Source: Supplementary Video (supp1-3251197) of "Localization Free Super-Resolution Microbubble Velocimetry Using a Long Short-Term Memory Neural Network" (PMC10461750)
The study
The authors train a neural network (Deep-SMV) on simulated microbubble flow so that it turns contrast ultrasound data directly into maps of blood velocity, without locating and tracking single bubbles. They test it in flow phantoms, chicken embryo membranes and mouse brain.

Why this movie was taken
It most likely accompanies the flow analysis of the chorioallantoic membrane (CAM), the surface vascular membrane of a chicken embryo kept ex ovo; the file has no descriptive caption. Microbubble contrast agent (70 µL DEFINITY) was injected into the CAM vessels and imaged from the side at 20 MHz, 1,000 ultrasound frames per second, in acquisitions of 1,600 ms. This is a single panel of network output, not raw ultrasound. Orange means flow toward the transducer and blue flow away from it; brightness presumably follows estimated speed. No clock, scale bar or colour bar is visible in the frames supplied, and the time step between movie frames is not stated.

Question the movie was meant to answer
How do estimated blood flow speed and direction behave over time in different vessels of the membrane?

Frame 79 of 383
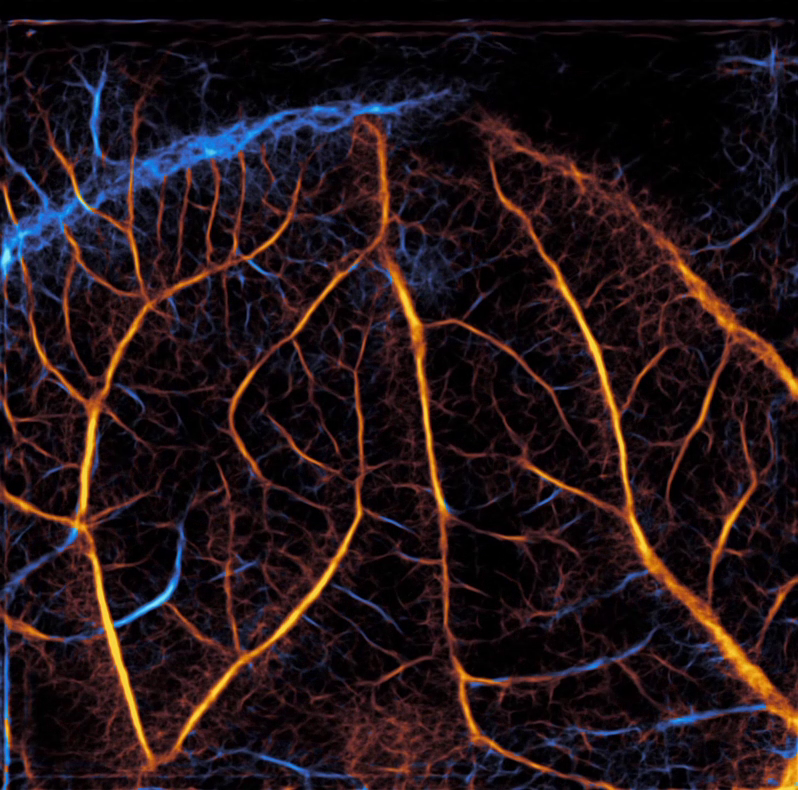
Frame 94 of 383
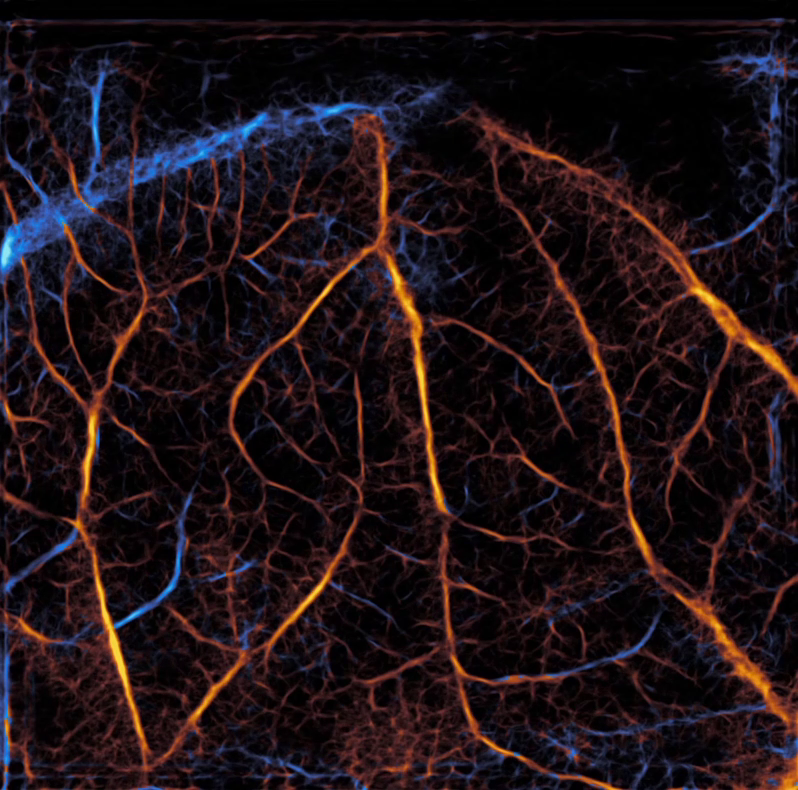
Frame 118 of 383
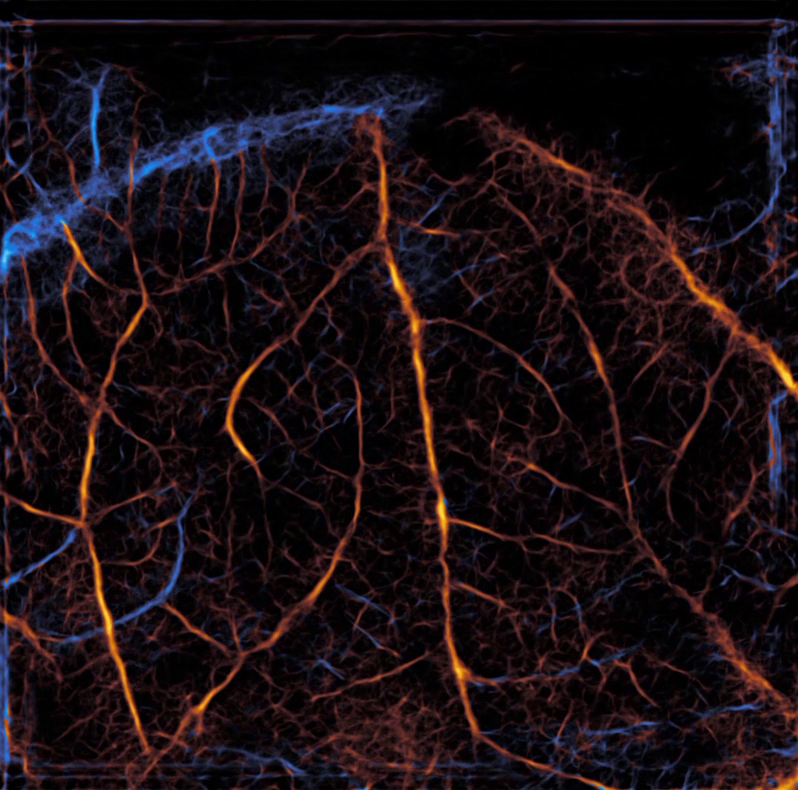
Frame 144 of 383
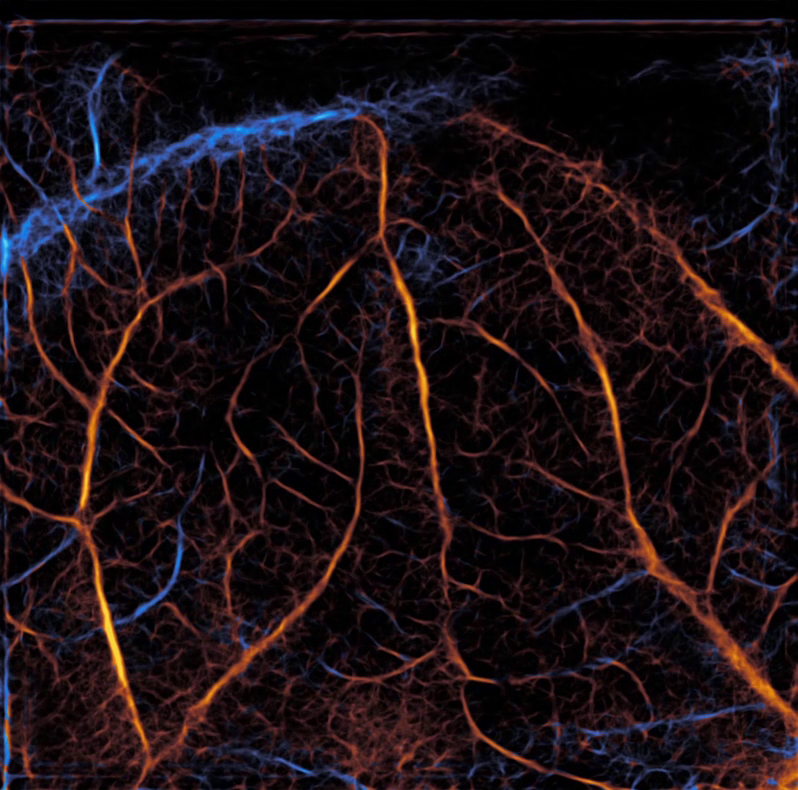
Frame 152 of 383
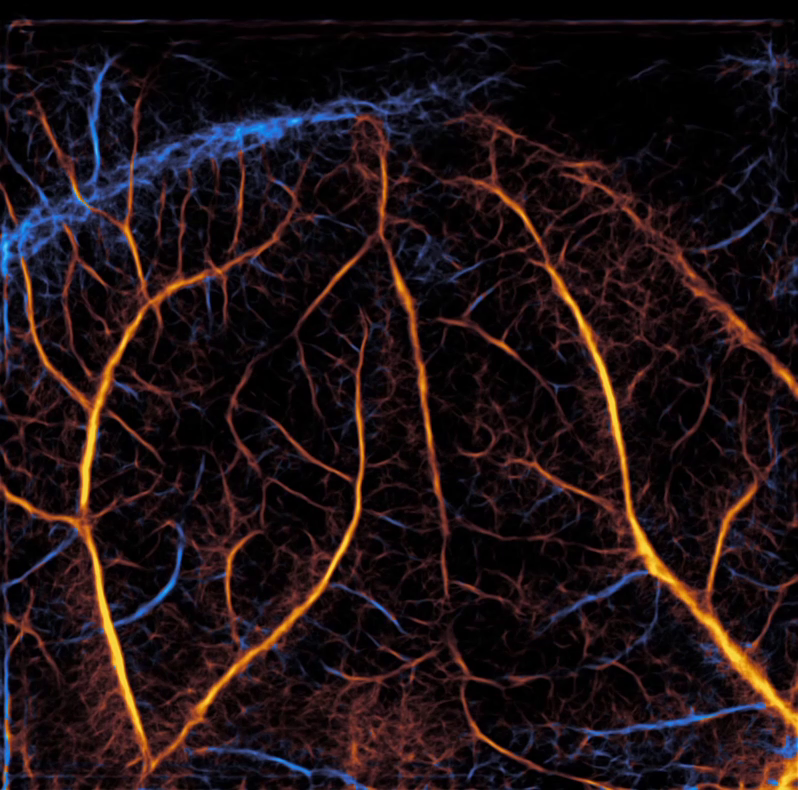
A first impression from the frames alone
A thin vessel appears to run unbroken from the probable artery (right trunk) to the probable vein (foot of central trunk). In frames 88, 153, 164 and 175 the curving vessel does not stop short of the right trunk. It turns and reaches the trunk's edge beside a side-vessel junction, giving a nearly continuous path between the two trees. The notes placed it only in the central tree. Its sign (mostly away from the transducer, then toward it near the central foot) would fit one-way flow from the right trunk to the central trunk if the transducer lies beyond the arch. It looks strongest near frames 77-94, 164-186, 284-295 and 383, roughly between the flanking and central peaks, although it is also strong at frame 11. It could be a low-resistance arteriovenous channel bypassing the capillary plexus, which would help explain how pulsation reaches the probable veins. The ordinary reading is a venous tributary whose tip overlaps the artery in projection.

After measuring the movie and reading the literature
Suspected artery-to-vein bypass looks like a vein tributary
In a flow movie of a chick embryo membrane, a thin vessel that seemed to join an artery directly to a vein is most likely a normal vein branch, because the paper's own photograph of the same vessels shows its tip stopping short of the artery.

First, what cannot be settled: no single bubble can be followed in this network output and there is no second movie or depth image. The case rests on one vessel, one movie and one photograph.

The movie shows a chick chorioallantoic membrane in which the paper labels the central trunk a vein and the right trunk an artery. The first reader saw a thin curved vessel apparently joining them and proposed a bypass of the capillary bed.

The vessel is real. The unbroken junction is not established. Mean signal is 40-50 grey levels along the body, falls to about 10 some 25 pixels from the artery, and gives way to a faint spot at the artery's edge. At a moderate threshold the path is continuous in 1 of 3 beats, frames 154-179; at a very low one, briefly in every beat. Only 4.3% of random background paths do as well, so the bridge is somewhat unusual. I do not know what it is. The haze along this artery has similar brightness, but its timing is mixed, so neither haze nor capillary flow is confirmed.

The photograph carries most weight. The same vessel is a tapering tributary of the central vein, with side twigs and a small forked tip that stops short of the artery, about where the movie's strong signal ends. The gap is roughly 0.2-0.3 mm, by hand registration.

Timing was the reader's best argument. The pulse here lags the artery by about 40-60 degrees, against 109-121 in the central trunk, and the lag falls toward the artery. Such a clean fall appears in 1 of 5 comparison branches of veins, from 90 to 17 degrees, and not in the other four. A shunt is therefore not needed to explain it, but the gradient does not exclude one. The vessel slows toward its tip, as all 5 of those branches do. This is consistent with a tributary but not decisive, since one of two arterioles is also slow at its artery end.

That blood collects from capillaries and runs from tip to vein is inference. The paper explains the venous delay by capillary crossing, and optical work describes arteries and veins of this membrane interlacing closely without joining (PMC6303259). Nothing here departs from that. Connections drawn by the network are weak evidence: its training lacked physiological constraints on connectivity, and the output jumps every 30 frames.

I put an ordinary tributary at 90% and a true bypass at about 4%. A lower-left vessel with no dark gap in the average would be a better place to test for direct connections, though contact or overlap is likelier there too.

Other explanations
1. Direct arteriovenous channel: about 4%. For: sign fits flow toward the vein; bridge in 1 of 3 beats; lag falls from vein-like to artery-like, a clean pattern in only 1 of 5 comparison branches. Against: optical gap; signal falls to about 10 levels in the gap; no bridge at threshold 20 in 2 of 3 beats.
2. Tip overlaps the artery in projection: about 4%. Against: no crossing is seen optically. The rest (about 2%) is unassigned.
What fills the last 30 px, if the tributary reading holds, is unresolved. (a) Haze or network output beside the bright artery, about 50%. For: blue haze of 8-17 levels (64 at one spot) occurs at 8 of 19 stations 22 px from the artery on this side, against 8.6 in the gap. Against: the halo test did not show one arterial timing; lags at those stations ran from 4 to 71 deg, and in frames 154-179 the trace lines up with the tip. (b) Real capillary flow in the gap, about 50%. For: mixed lags fit small vessels. Against: not resolvable in the printed photograph.

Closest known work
PMC6303259 (passages opened) is the nearest: chick chorioallantoic arteries and veins interlace and approach narrowly without joining, with capillaries between; direct shunts are described as detrimental. Same anatomy; it used optical red-cell tracing. Nothing is left as new here.
PMC10461750 (opened): same data; vein lags artery; this tributary is shown but not described.
PMC4696805 (search summary only): pulsatile geometry of chorioallantoic arteries.
PMC7214844 (search summary only): pulsatile flow in small human cortical veins.

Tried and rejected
Continuity in selected frames as proof: 16% of random background placements also give one. Phase gradient as a test: a clean fall in 1 of 5 comparison branches, so not decisive either way. Slow flow at the artery end as a test against a shunt: weakened by one arteriole that does the same. Halo-timing test: came out mixed, lags 4-71 deg, so the halo account is not confirmed. Orange-blue switch along the vessel as a reversal: the vessel is nearly horizontal there, so the axial sign is unstable. Numerical registration to the optical figure: figure files are not in the sandbox, so it was done by hand. Searches returned no chick-membrane shunt of this kind.

